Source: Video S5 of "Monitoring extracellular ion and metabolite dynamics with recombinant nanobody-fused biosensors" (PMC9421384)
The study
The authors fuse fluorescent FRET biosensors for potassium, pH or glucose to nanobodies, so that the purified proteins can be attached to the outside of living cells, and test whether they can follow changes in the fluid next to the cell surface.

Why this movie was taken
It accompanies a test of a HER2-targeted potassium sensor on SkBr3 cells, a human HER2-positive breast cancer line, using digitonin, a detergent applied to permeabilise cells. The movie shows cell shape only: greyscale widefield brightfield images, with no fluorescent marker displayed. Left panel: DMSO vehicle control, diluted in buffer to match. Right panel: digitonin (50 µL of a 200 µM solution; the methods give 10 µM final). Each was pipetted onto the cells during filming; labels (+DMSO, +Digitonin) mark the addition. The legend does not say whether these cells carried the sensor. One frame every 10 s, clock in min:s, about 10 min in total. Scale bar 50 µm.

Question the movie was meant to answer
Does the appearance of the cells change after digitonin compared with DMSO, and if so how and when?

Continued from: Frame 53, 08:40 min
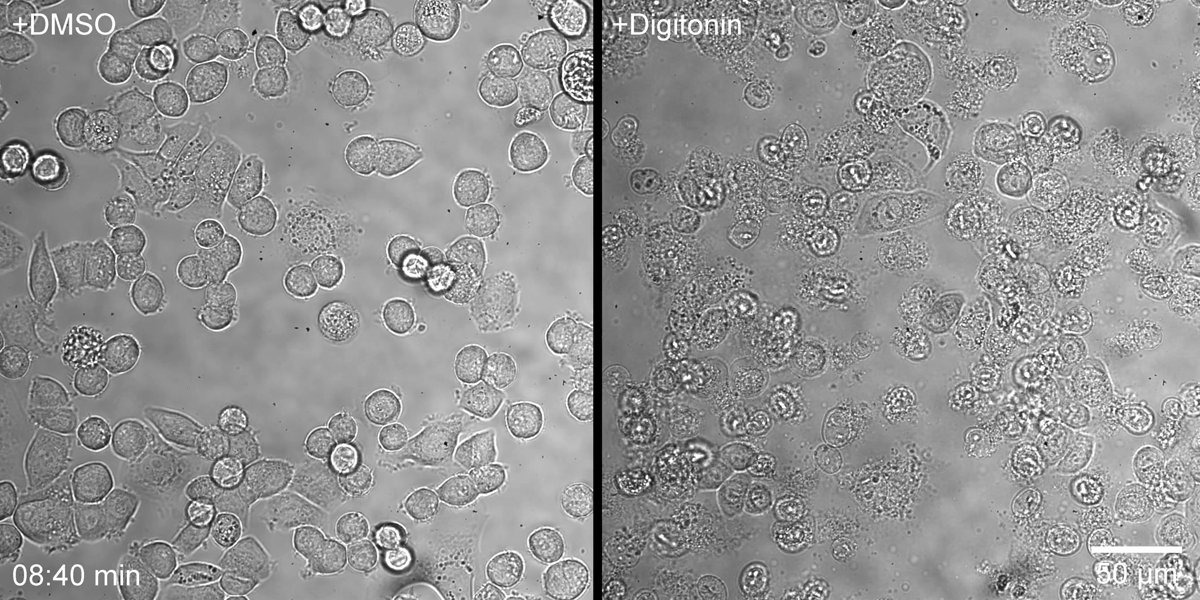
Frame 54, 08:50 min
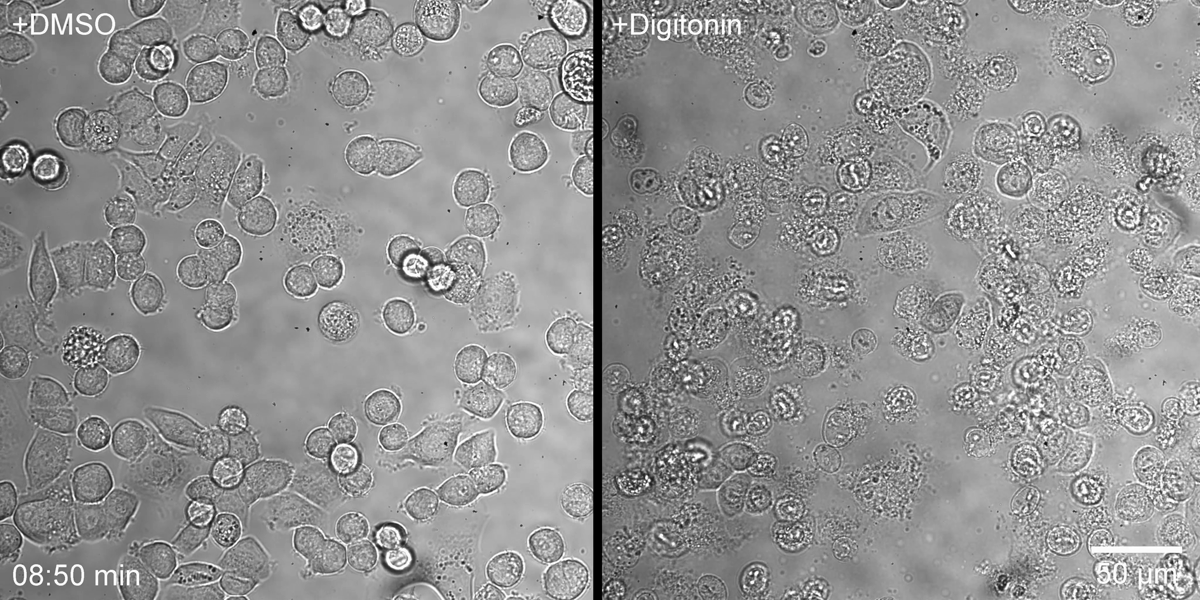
Digitonin's effect is now mostly rearrangement inside cells that have already opened, although one late holdout is weakening: the swollen surviving partner of the earlier touching pair, intact for minutes after its neighbour failed, is losing the brightness of its rim. Beside it, the round body displaced from that failed neighbour has regained a crisp rim. It was sharp until about 08:30 and faint at 08:40, so a change in height through focus explains this better than swelling. In a coarsely granular remnant next to a bright-rimmed cell, a round outline now shows among the granules, and another large remnant shows a similar body toward one side. These are probably nuclei, freed from view-obscuring cytoplasm as organelles disperse and the weakened cytoskeleton lets go. Nuclear swelling could contribute, because a nucleus no longer surrounded by concentrated cytosolic protein can take up water, but one step cannot show it.

A diffuse shadow near one remnant is probably loosened material drifting above it. One spread, nucleated cell still keeps its sharp border, and DMSO cells do not change, so the divergence remains specific to digitonin.

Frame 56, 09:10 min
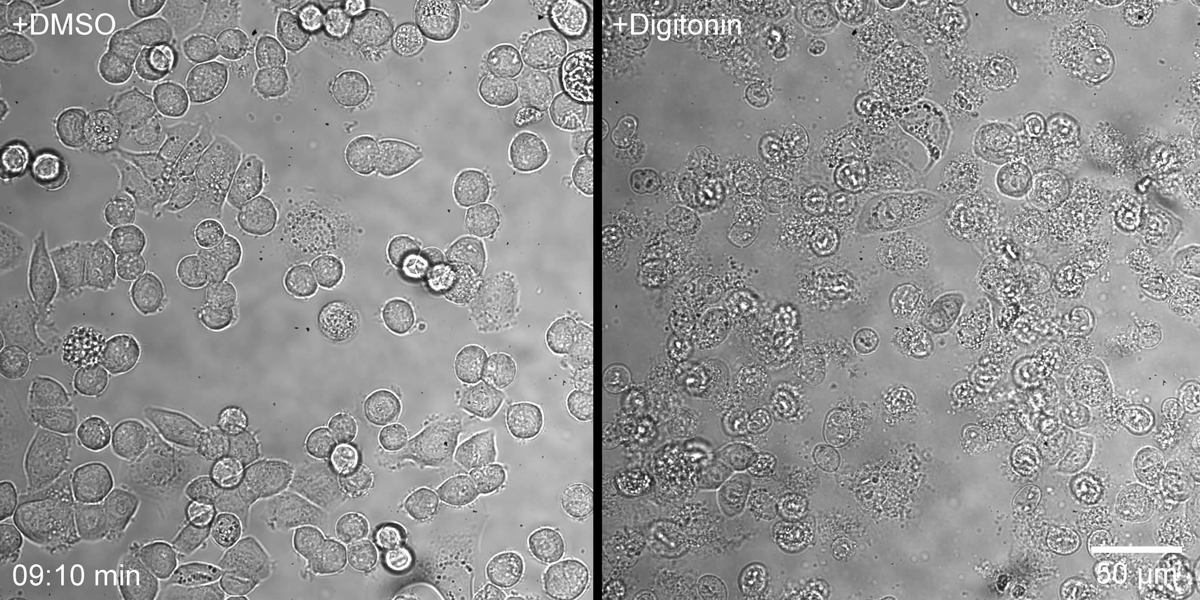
Digitonin is still opening late holdouts, now several within twenty seconds, so membrane failure had not ended. The large, rounded cell above the one with dark granules coarsens and starts losing its border at 09:00 and is a rimless granular mass by 09:10, about 7 min 40 s after the label. The surviving partner of the earlier touching pair loses its rim by 09:00, more than three and a half minutes after its neighbour, and by 09:10 a nucleus-like body bulges from it. A small rounded cell in another packed cluster fails at 09:00. These late, abrupt losses again fit membranes reaching their own thresholds and letting cytosol drain.

A round body next to the smooth oval cell grows clearer as granules leave it, probably a nucleus. Another, beside the densely rimmed cell, also clears, but it is about as wide as the cell that was there, so it could be a swollen nucleus or the remnant's own membrane shell. Near the field's edge, a dark clump shifts and lightens as blurred material drifts past, consistent with weakened anchorage.

The dense, oval and spread nucleated cells keep their borders; DMSO cells do not change.

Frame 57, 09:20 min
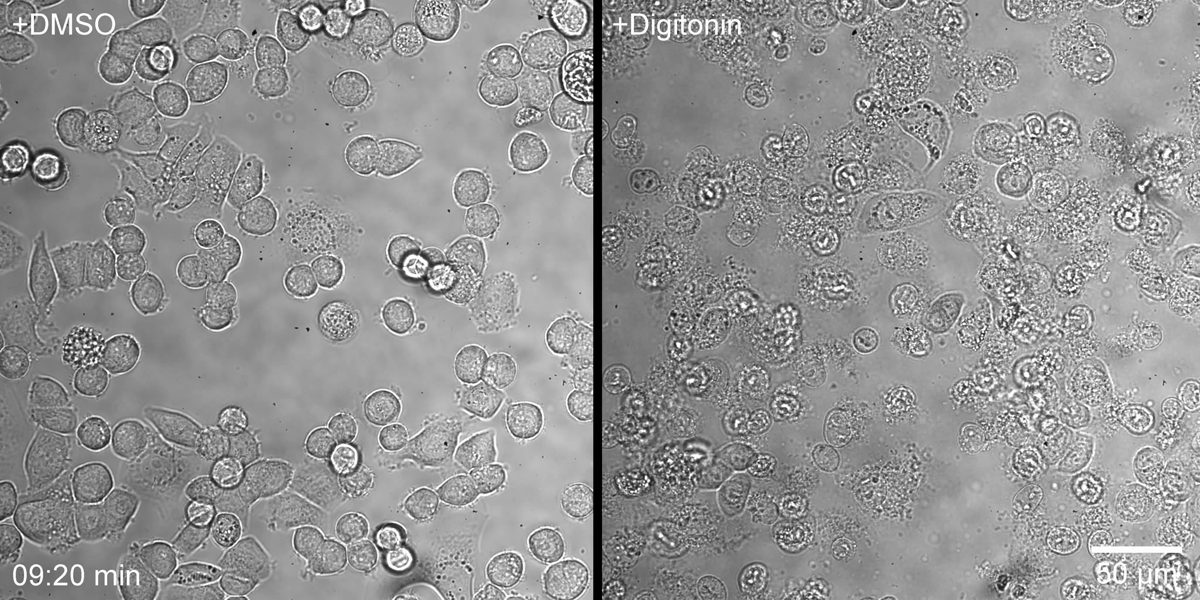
Digitonin's effect over these ten seconds is mainly rearrangement of cells that are already open, with no clear new failure starting. The large cell that lost its border by 09:10 is still a rimless granular mass, so its change was lasting, as expected if soluble cytosol had escaped, and not a brief focus shift. In the packed-cluster cell that opened at 09:00, a smooth, nucleus-like body pushes further out while granules collect on the other side: the same sequence seen in earlier failures, now following rim loss within about twenty seconds.

Near the field's edge, granular material shifts and looks sharper while the blurred shadows around it change shape. Weakened adhesion probably lets remnants move with the fluid, though settling into focus could add to this. The round body beside the densely rimmed cell stays distinct but does not clearly enlarge, so this step does not strengthen the case for nuclear swelling.

The dense, oval and spread nucleated cells, and the one with dark granules, keep their borders. They may have higher membrane thresholds, but ion leaks too small to alter their form remain possible. The DMSO cells are unchanged.

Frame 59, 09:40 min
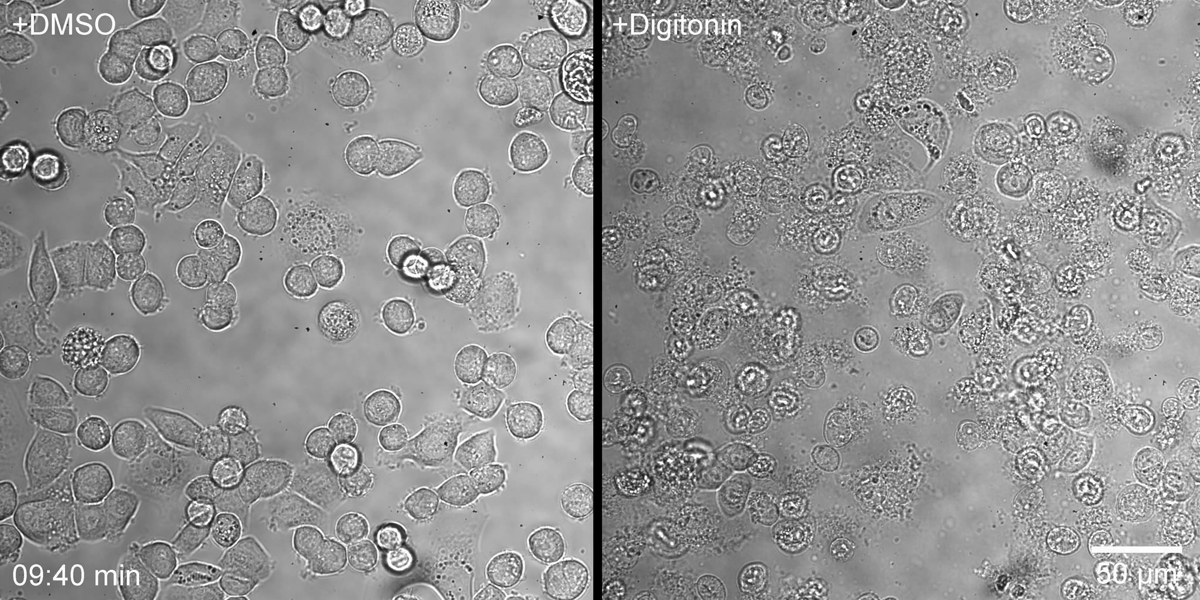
Loosened material keeps moving among cells that digitonin has already opened, and I see no clear new membrane failure in these 20 seconds. Near the field's edge, the blurred shadow that lay between a granular remnant and a bright round body shifts toward the remnant by 09:30 and overlaps its lower side by 09:40. As it clears, the round body shows a sharper rim and central spot. It was probably unmasked, perhaps with some settling into focus, so its new edge should not be read as a membrane resealing. The shadow is probably detached cell material above the focal plane, carried by fluid; neighbouring remnants hardly move, so their residual anchorage still differs.

The densely rimmed, oval and spread nucleated cells, and the one with dark granules, keep their borders more than eight minutes after the label. They have not visibly lost their cytosol, though smaller ion leaks remain possible. DMSO cells are unchanged.

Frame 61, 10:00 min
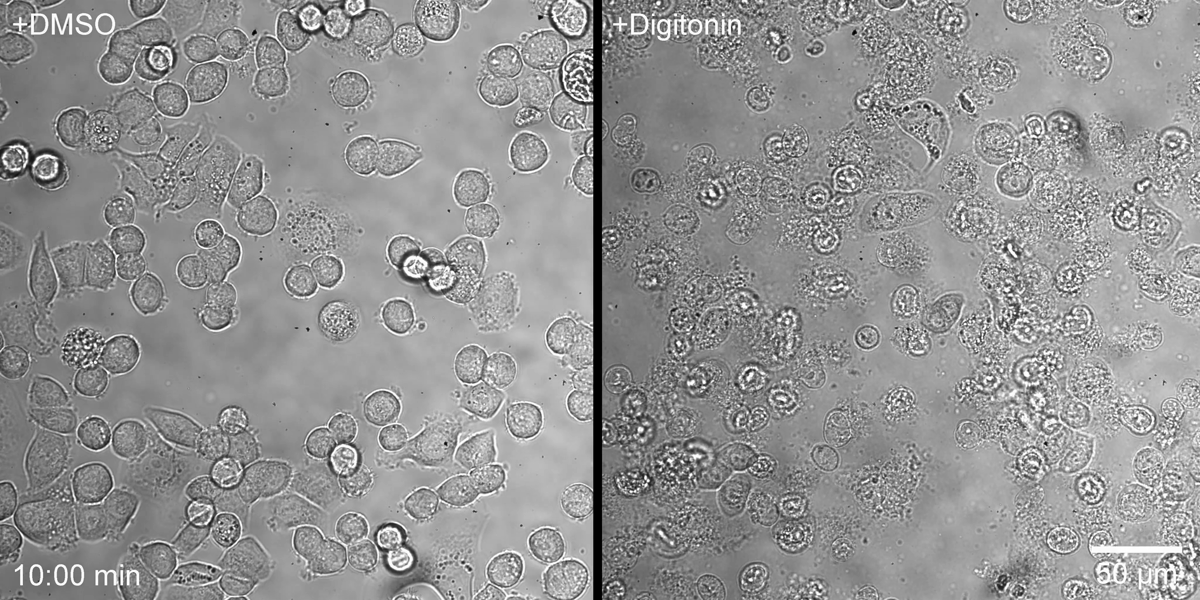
Digitonin is still ending the last holdouts more than eight minutes after the label: one large rounded cell in a packed cluster, which already held coarse granules inside a smooth edge, loses that edge by 10:00. Elsewhere opened cells keep shedding loose material. The shadow over one granular remnant drifts on in the direction it was already moving, by about 25-30 µm in these 20 seconds, and by 10:00 partly covers the rimmed body beside a small sphere. That steady path fits detached cell material carried above the focal plane by fluid. The uncovered remnant shows a round, probably nuclear, body. The covered body darkens as the shadow arrives, so overlap, not a change inside it, is the likely cause.

The densely rimmed, oval and spread nucleated cells, and the one with dark granules, still keep their borders. Over ten minutes, DMSO has left cell form essentially unchanged, whereas digitonin acted after about 130-140 seconds and then cell by cell, probably releasing cytosol while leaving nuclei and organelles. Brightfield cannot show when potassium began to leak, which may have been earlier.

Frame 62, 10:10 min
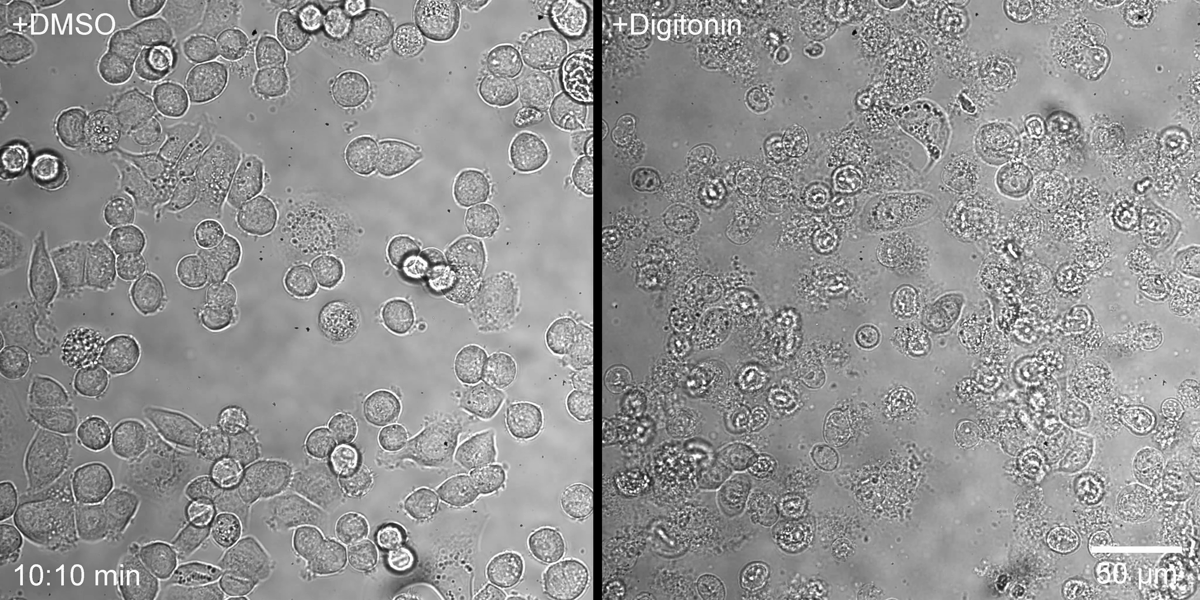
Cells that digitonin has already opened show no further change of form in these ten seconds, and no new membrane failure is clear; only loose material moves. The shadow that lay along one side of the rimmed body beside the small sphere has mostly crossed to its far edge, leaving a fainter smear behind. It keeps its earlier direction, moving roughly 15-20 µm in ten seconds, as expected for detached cell material carried above the focal plane by fluid.

The body still looks darker than before the shadow arrived, because part of the shadow remains over it. Its dark rim and bright central spot were there earlier, when nothing covered it, so they belong to the body, probably a displaced nucleus sitting slightly out of focus.

The densely rimmed, oval and spread nucleated cells, and the one with dark granules, keep their borders, so they have probably retained most of their cytosol, though ions may be leaking. The DMSO cells are unchanged.

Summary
SkBr3 cells depend on a cholesterol-containing plasma membrane to hold in ions and the protein-rich cytosol that makes them stand out from the medium. Digitonin is known to bind this cholesterol and make the membrane leaky. Both populations were stable at baseline, apart from one blebbing cell and one flat cell slowly advancing its margin, and were labelled as dosed at 01:30. Digitonin-treated cells kept their form for another two minutes. At 03:40-03:50 the flat cell withdrew its margin, a refractile sphere collapsed and a rounded cell lost its rim. Others followed one by one: several rounded cells swelled as their edges faded, then became rimless and coarsely granular. Most had changed by 06:40, with failures continuing to about 10:00. This fits ion and water entry followed by escape of soluble cytosol, leaving nuclei and organelles; nucleus-like bodies were often pushed to one side, and some material drifted off. A few cells kept their borders to 10:10. DMSO cells kept their borders, although a spread cell reshaped and a few loose spheres dimmed gradually.

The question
Yes. Digitonin changes cell appearance markedly: cells lose rims and refractility, turn granular, and reveal nucleus-like bodies. The panels match at 02:40, separate at 03:40-03:50 (130-140 seconds after the label), differ strongly by 06:40, and remain different at 10:10. The movie answers this visible question clearly for these two fields. Because some DMSO spheres also dim, though over minutes and not within ten seconds, sphere fading alone is weaker evidence than the widespread loss of attached-cell borders. The movie only partly supports permeabilisation, because no dye or released protein was followed, and it cannot time potassium loss, which could precede the shape change. One field per condition, with no replicates shown, limits generality.

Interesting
1. Neighbouring cells failed minutes apart, and a few kept their borders. In one touching pair, the second cell outlasted the first by more than three and a half minutes while already swollen. Membrane cholesterol, cell state or shielding from detergent could set each threshold. I am confident of the stagger but not of its cause. Stain cholesterol, add a membrane-impermeant DNA dye, and compare isolated with packed cells across digitonin doses.

2. Several rounded cells swelled before or as they lost their rims: in five followed here the footprint grew by roughly 10-30%, mostly within a minute or two, against about 10% at most, and slowly, in DMSO cells. This suggests that a leak to ions came first and trapped protein drew in water, as in the colloid-osmotic lysis known from pore-forming toxins (PMC6024578), before larger openings released protein. I am moderately sure of the swelling, less of the mechanism, since brightfield poorly measures height. Follow cytosolic GFP, potassium and three-dimensional volume together, with and without an osmotic protectant.

3. Nucleus-like bodies were pushed out of the granular material, often within about half a minute of rim loss, and some seemed to enlarge. Nuclei may lose cytoskeletal support, be squeezed out by a contracting remnant, or take up water once cytosolic protein has gone; in fission yeast, colloid osmotic pressure across the envelope sets nuclear size (PMC9410708). Displacement is likely, swelling uncertain because focus can mimic it. Label DNA, nuclear envelope and actin, take z-stacks, and test whether adding inert macromolecules to the medium prevents enlargement.

